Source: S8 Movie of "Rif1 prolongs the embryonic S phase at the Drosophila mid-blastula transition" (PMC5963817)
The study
The authors use live microscopy and genetics in early Drosophila melanogaster embryos, whose nuclei divide rapidly and in synchrony in a shared cytoplasm, to study how DNA replication and the cell cycle are timed around the mid-blastula transition (cycle 14). They test the part played by Rif1, a chromatin-binding protein supplied by the mother.

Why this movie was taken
It compares a wild-type embryo (left) with a rif1 embryo (right), laid by a mother homozygous for a deletion of rif1. Both were injected with GFP-HP1a protein, a fluorescent heterochromatin protein used here to make the nuclei visible; it is shown in greyscale. Filming starts in cycle 12 and continues through cycle 14. Z stacks were taken with a spinning disk confocal and a 20× air objective, every 1 min 20 s according to the caption. Each panel has its own clock (h:min:s), running from 0 to about 1 h 43 min. The scale bar appears to read 35 µm.

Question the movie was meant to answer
How do the nuclear cycles of an embryo lacking maternal Rif1 compare with those of a wild-type embryo over this period?

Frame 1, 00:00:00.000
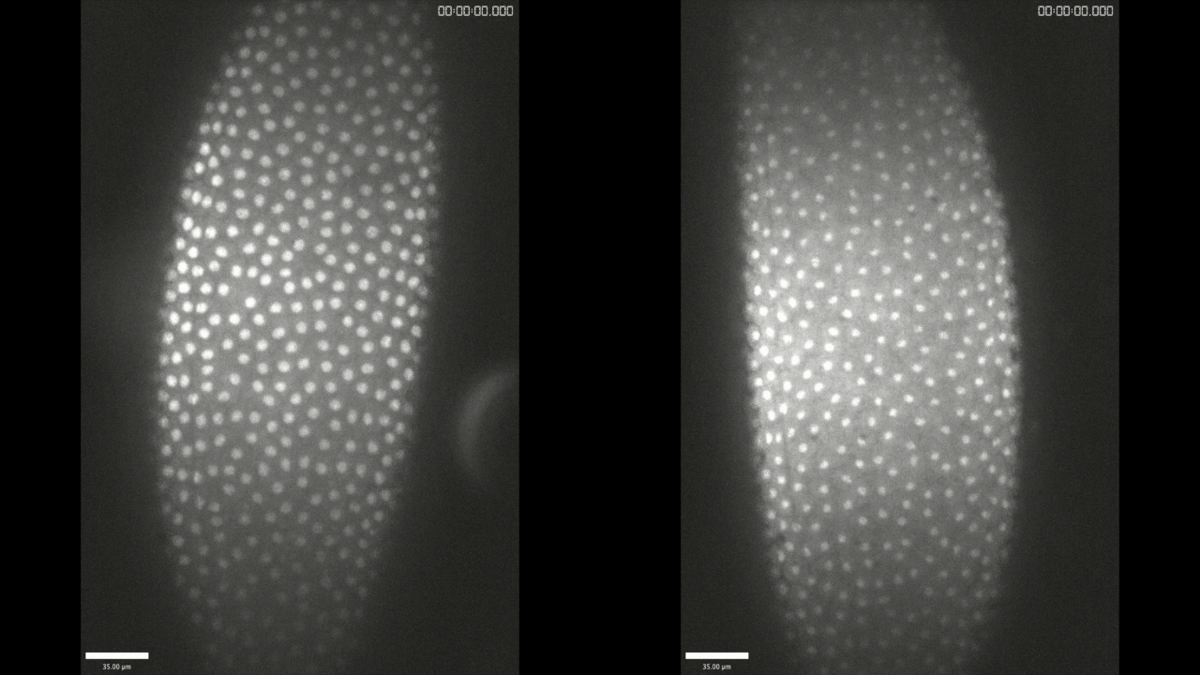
These are two syncytial Drosophila embryos, in which hundreds of nuclei lie just under the surface in one shared cytoplasm and cycle without full cell membranes between them. Maternally supplied proteins drive cycles of S phase and mitosis with almost no gap phases. From other work, interphase lengthens modestly through cycles 11 to 13, then greatly at cycle 14, when Cdk1 activity falls and satellite DNA begins to replicate late. Rif1 is thought to hold back that late-replicating heterochromatin by bringing in phosphatase PP1, which opposes the kinases that fire origins. Removing maternal Rif1 therefore tests whether S phase, and with it the interval between mitoses, still lengthens on schedule.

Both embryos appear to be in interphase of about cycle 12: GFP-HP1a is concentrated in separate, evenly spaced nuclei, as expected when nuclear envelopes are closed and the protein has been imported. Wild-type nuclei are round and fairly large. The rif1 nuclei are smaller and more compact, against a brighter cytoplasm, so they have probably just left mitosis 11 and are still importing protein and swelling, though a different injected dose could also raise the cytoplasmic signal. A starting offset like this means cycle lengths should be compared from mitosis to mitosis, not by matching clock times.

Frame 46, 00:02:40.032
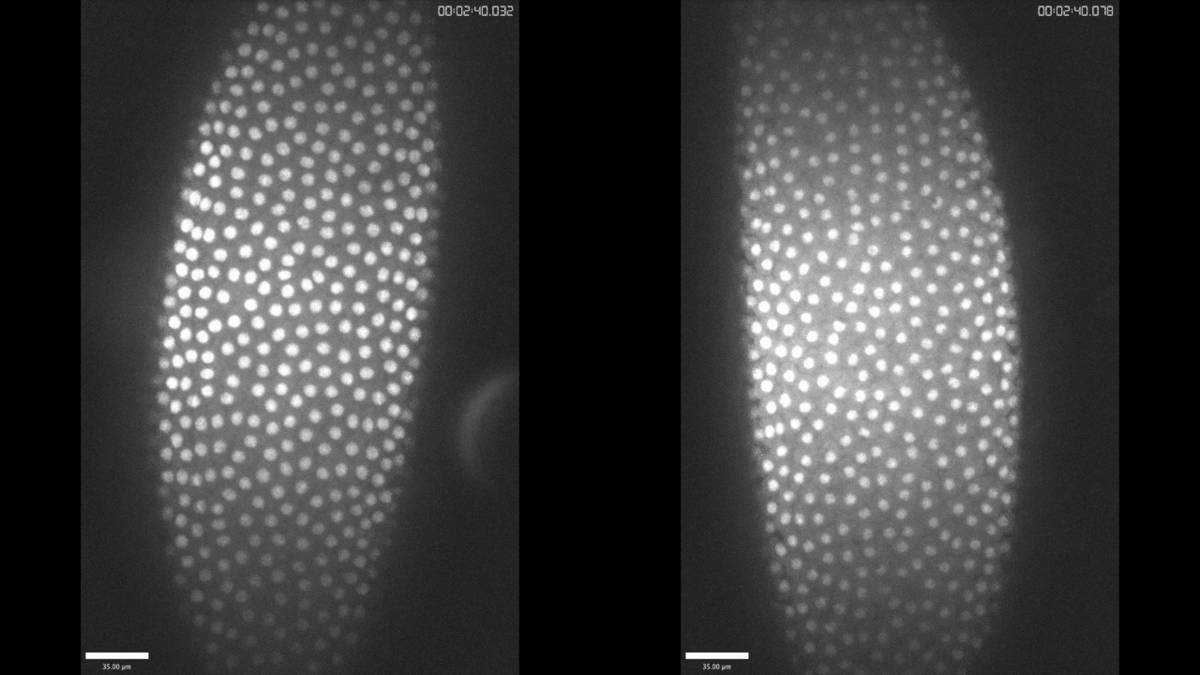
Both embryos are advancing through interphase of about cycle 12, their nuclei importing protein and swelling as S phase presumably runs inside them. GFP-HP1a rises in every nucleus and the nuclei enlarge without changing number or arrangement, so none has divided. In wild type the cytoplasm between them also darkens, as expected if the injected protein is moving from the shared cytoplasm through nuclear pores and onto chromatin, rather than the whole embryo simply brightening.

The rif1 nuclei go from small and compact to round and fuller, which supports the earlier reading that they had just left mitosis. They now resemble the wild-type nuclei of one to three minutes ago, so the rif1 embryo probably started only slightly behind. Wild-type nuclei were evidently still growing at the start too. Import and nuclear growth therefore proceed without maternal Rif1; nothing yet shows whether S phase length differs, since this marker does not report replication directly.

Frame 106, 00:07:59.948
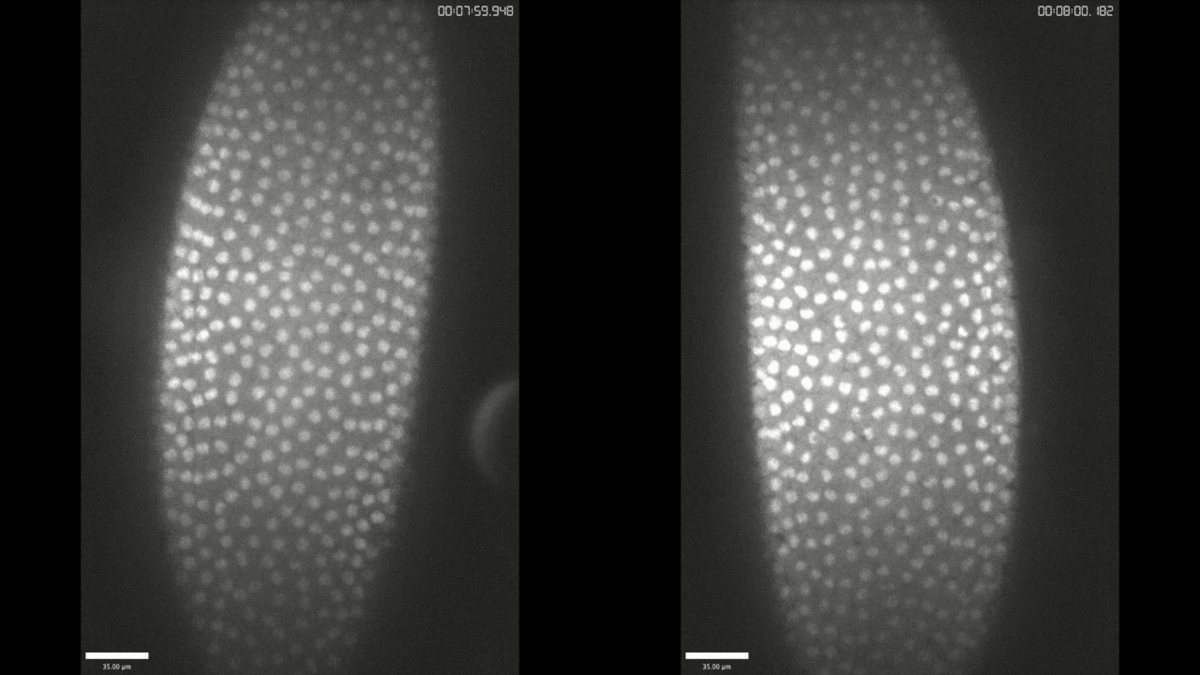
The wild-type embryo has entered mitosis 12, and the rif1 embryo is following closely. Wild-type nuclei keep filling with GFP-HP1a until about 5:20. By 6:40 those toward one end are dimming, and by 8:00 nuclei everywhere stand out only about half as strongly as before, still mostly round, while the cytoplasm between them has brightened. This reciprocal change suggests protein escaping through a permeabilised nuclear envelope rather than bleaching. Cdk1 activation probably drives it, and in other systems Aurora B phosphorylation of histone H3 also loosens HP1 from chromatin. Release crosses the embryo within a sample or two, as expected with a shared cytoplasm, and none has divided.

The rif1 nuclei go on filling until about 6:40, then become angular and more compact at 8:00 yet keep most of their signal, so they are probably condensing as release begins. The rif1 embryo thus remains slightly behind, much as it began. Interphase 12 therefore looks broadly similar without maternal Rif1, though 80-second sampling and the unseen start of the cycle could hide a small difference.

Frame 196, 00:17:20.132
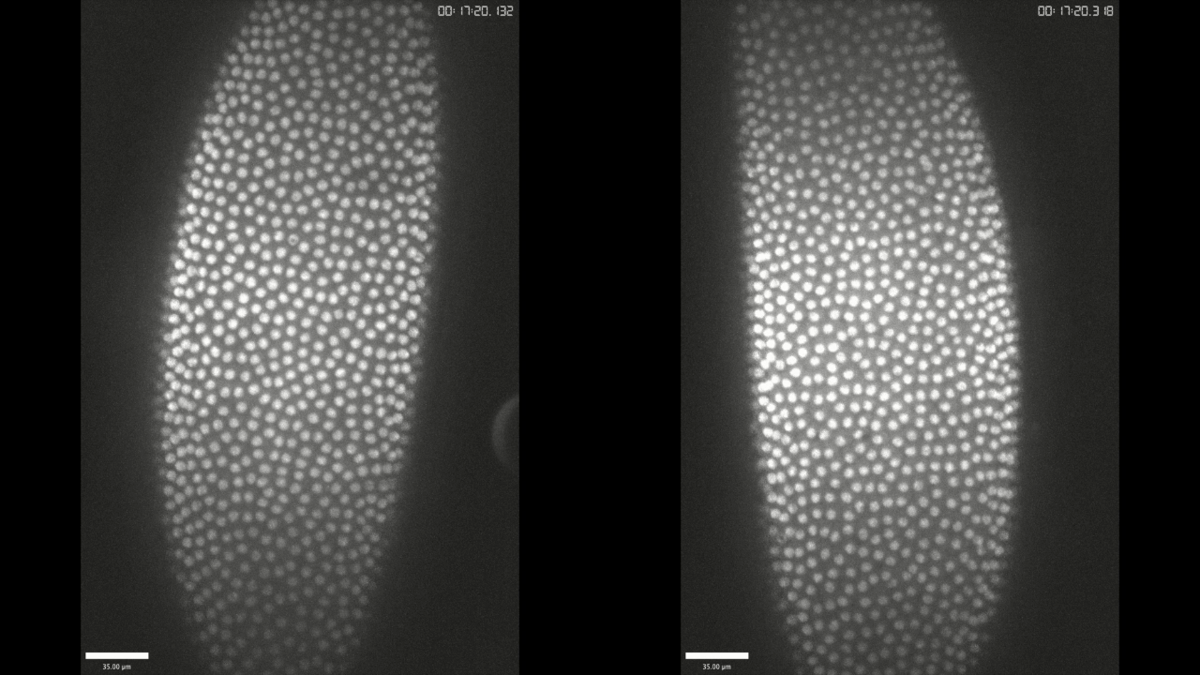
Both embryos have completed mitosis 12 and are refilling their nuclei in interphase 13, so the rif1 embryo divides across its surface without maternal Rif1. By 10:40 GFP-HP1a is largely dispersed, and wild type shows faint, elongated shapes, probably soluble protein in the membrane-bounded region around each spindle. At 12:00 compact daughter chromatin is recovering signal over much of the wild-type surface, while one end still shows streaks, so division sweeps along the embryo as a wave, as expected when Cdk1 activity spreads through shared cytoplasm. The rif1 embryo is mostly still in the streaked stage at 12:00 and shows daughters at 13:20, about one sample behind, as before.

By 17:20 both have roughly twice as many round, evenly spaced nuclei. They swell and brighten as the cytoplasm darkens, consistent with rebuilt envelopes and renewed import. Mitosis 12 thus shows no obvious rif1 defect, though subtle segregation errors would be unresolved here. Interphase 13 can now be timed from its start.

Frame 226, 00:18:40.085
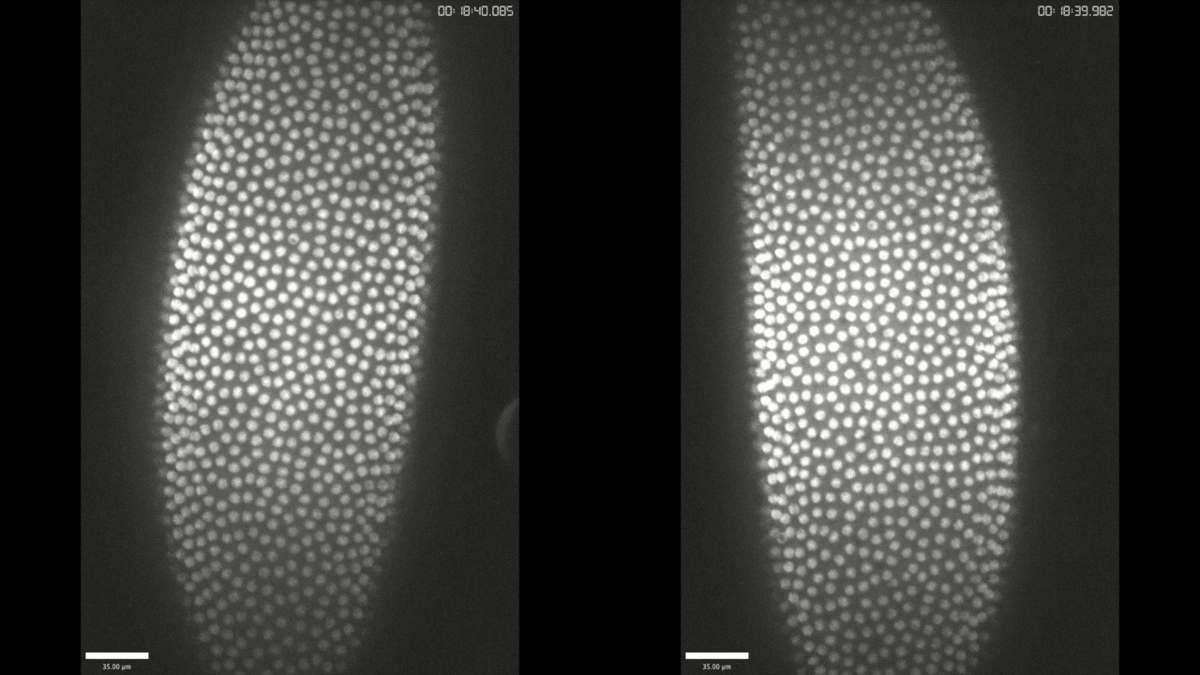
Both embryos continue through interphase 13, with the nuclei still importing protein and growing. In this single 80-second step the wild-type nuclei become slightly larger and brighter while the cytoplasm between them darkens, so GFP-HP1a is still moving from the shared cytoplasm into the nuclei. The rif1 nuclei make the same shift, more modestly, against a cytoplasm that stays somewhat brighter, which fits their slightly later exit from mitosis 12 but could also reflect the injected dose.

Nuclei keep their number and positions in both embryos, and none shows the angular, condensed shape that preceded mitosis 12. About 6 to 7 minutes after daughter chromatin appeared in wild type, and 5 to 6 in rif1, neither is visibly entering mitosis. S phase 13 is presumably under way, but overall nuclear signal cannot show whether the satellite DNA is replicating earlier without Rif1.

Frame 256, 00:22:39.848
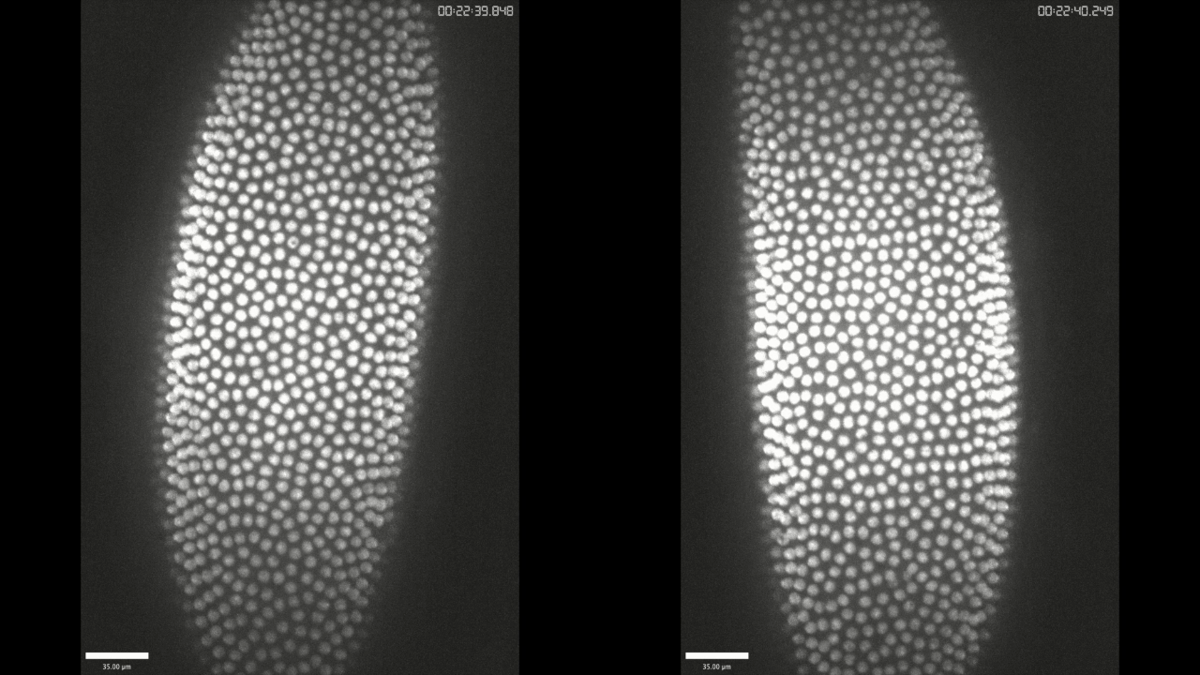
Both embryos are still in interphase 13, their nuclei continuing to fill, so the mitotic switch has not yet been thrown in either. Over these four minutes the nuclei swell and brighten while the cytoplasm between them darkens, as expected if envelopes are intact and GFP-HP1a import continues. The rif1 nuclei gain strongly and now match wild type in size and roundness, so the earlier lag was probably a difference in stage. Nuclei hold their number and arrangement, with no condensation or release of protein.

About nine minutes have passed since daughter chromatin appeared in rif1 and nearly eleven in wild type. Whether interphase 13 differs between them cannot be judged until one releases its protein. In other work, slower satellite replication and the Chk1 checkpoint together delay Cdk1 activation in cycle 13, so this is the first cycle filmed from its start in which losing Rif1 could shorten the wait. Many nuclei are too bright to show whether HP1a foci differ inside.

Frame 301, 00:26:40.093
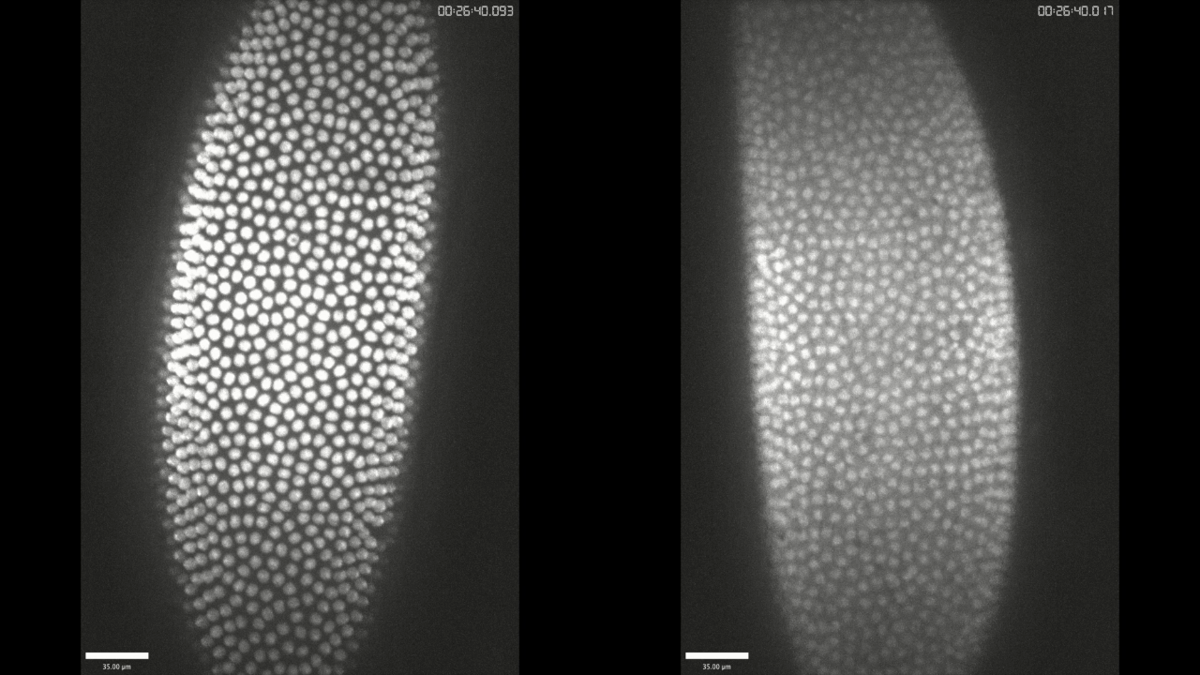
The rif1 embryo now enters mitosis 13 while the wild-type embryo stays in interphase, reversing their earlier order. The rif1 nuclei are still full at 24:00. By 25:20 they are losing GFP-HP1a, most clearly toward the visible ends and along the centre of the exposed surface, as the cytoplasm brightens. By 26:40 the loss has spread nearly everywhere, leaving dimmer, slightly smaller nuclei that keep their positions. This matches mitosis 12 and fits envelope permeabilisation and HP1a release as Cdk1 activity rises; none has visibly divided. Wild-type nuclei instead keep filling and retaining the protein.

The rif1 nuclei took about 12 minutes from daughter chromatin to release, whereas wild type has passed 14.5 without releasing. Interphase 13 is therefore shorter here. In other work, Rif1 adds a brief delay to satellite replication that slightly prolongs S phase even before cycle 14 (PMC9245680). Probably, without it, S phase ends earlier and Chk1 restrains Cdk1 for less time. Replication itself is not shown, and embryo-to-embryo variation remains possible.

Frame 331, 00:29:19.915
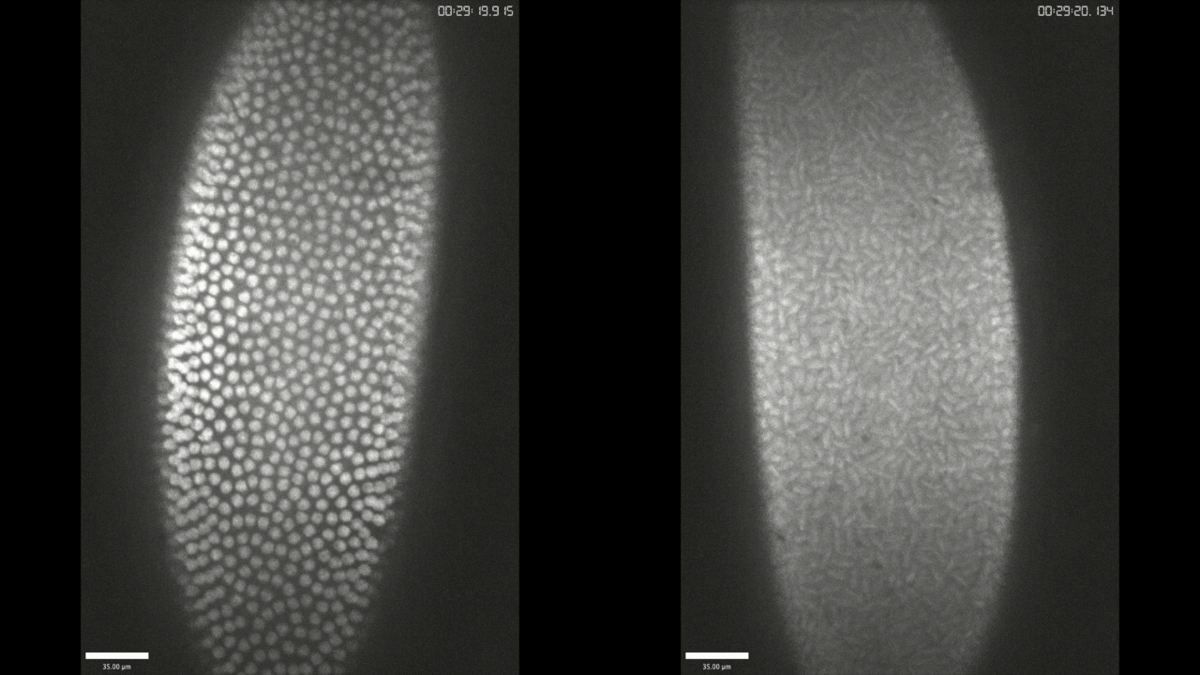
The wild-type embryo now starts mitosis 13 while the rif1 embryo is already well into it. Wild-type nuclei first dim slightly in one patch and toward one end at 28:00. By 29:20 they have given up roughly half of their GFP-HP1a contrast over the centre, and more toward the leading end, as the cytoplasm brightens. Most are still round, and nuclei along one flank and at the opposite end stay brighter. Release therefore spreads as a front, probably a wave of Cdk1 activation with envelope permeabilisation behind it. None has divided.

The rif1 nuclei give way to faint elongated shapes, beginning at 28:00 and covering the surface by 29:20. As in mitosis 12, these are probably protein in the region around each spindle; chromosomes and daughters are not resolved.

From daughter chromatin to release, interphase 13 lasted about 16 to 17 minutes in wild type and 12 in rif1, so the gap is roughly 4 to 5 minutes, several samples wide. This fits Rif1 helping to prolong cycle 13, although only one embryo of each is shown.

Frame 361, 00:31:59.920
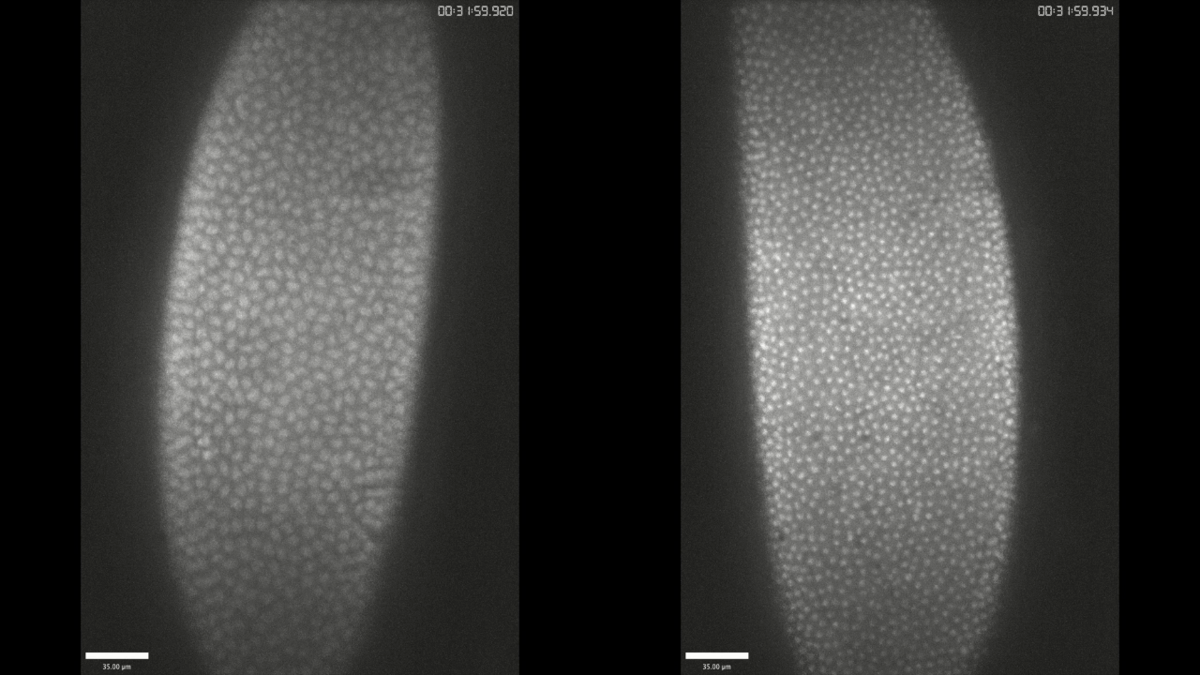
The rif1 embryo finishes mitosis 13 and enters cycle 14 while the wild-type embryo is still in mitosis 13. At 30:40 the rif1 spindle-like streaks give way to tiny points of GFP-HP1a. By 32:00 these are compact daughter nuclei, brighter and about twice as numerous as before mitosis, as expected when chromosomes decondense, HP1a rebinds and envelopes rebuild. Mitosis took roughly 4 to 5 minutes from mid-release to daughters, much as in cycle 12, so the rif1 lead arises mainly from the shortened interphase rather than faster division.

Wild-type nuclei dim everywhere by 30:40 and become faint ovals by 32:00, probably protein around forming spindles; no daughters are visible. Their release takes two to three samples to complete. In other work, mitosis 13 runs longer than mitoses 10 to 12 in normal embryos (PMC3813724), so a slow passage here is expected. Stronger Chk1 restraint could also make Cdk1 activity rise more gradually, though neither is measured here.

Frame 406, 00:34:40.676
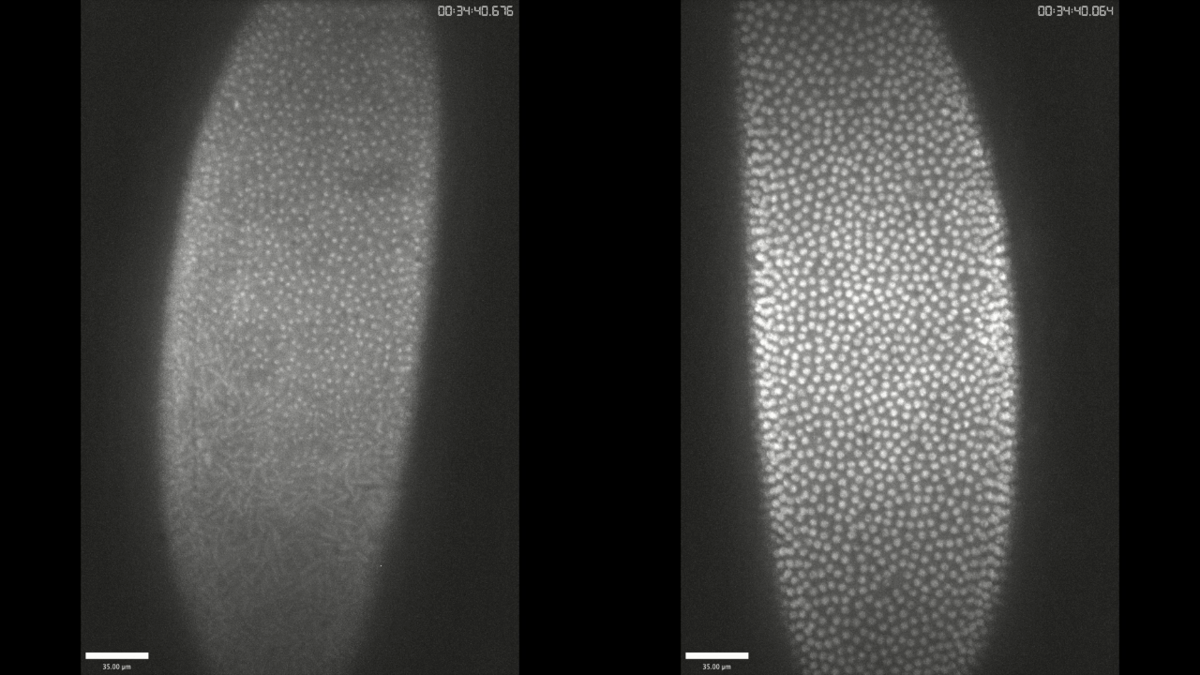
The wild-type embryo is leaving mitosis 13 while the rif1 embryo, already in interphase 14, rebuilds its nuclei. At 33:20 wild-type ovals have become narrow streaks over most of the surface, with ovals persisting toward one end. By 34:40 tiny GFP-HP1a points, probably daughter chromatin rebinding HP1a, cover most of the surface, while that later end is now streaked. Mitotic exit thus follows the same order across the embryo, as expected if a wave of Cdk1 activation sets when each region later inactivates it.

The rif1 nuclei swell and brighten quickly into round, closely and fairly evenly spaced nuclei, so import has resumed and no widespread nuclear loss is visible.

Timed from daughters to daughters, which avoids judging when release began, cycle 13 lasted about 22 to 23 minutes in wild type and 17 to 19 in rif1. This independently supports a cycle shortened by about 4 to 5 minutes. Whether rif1 also shortens interphase 14 can now be followed.

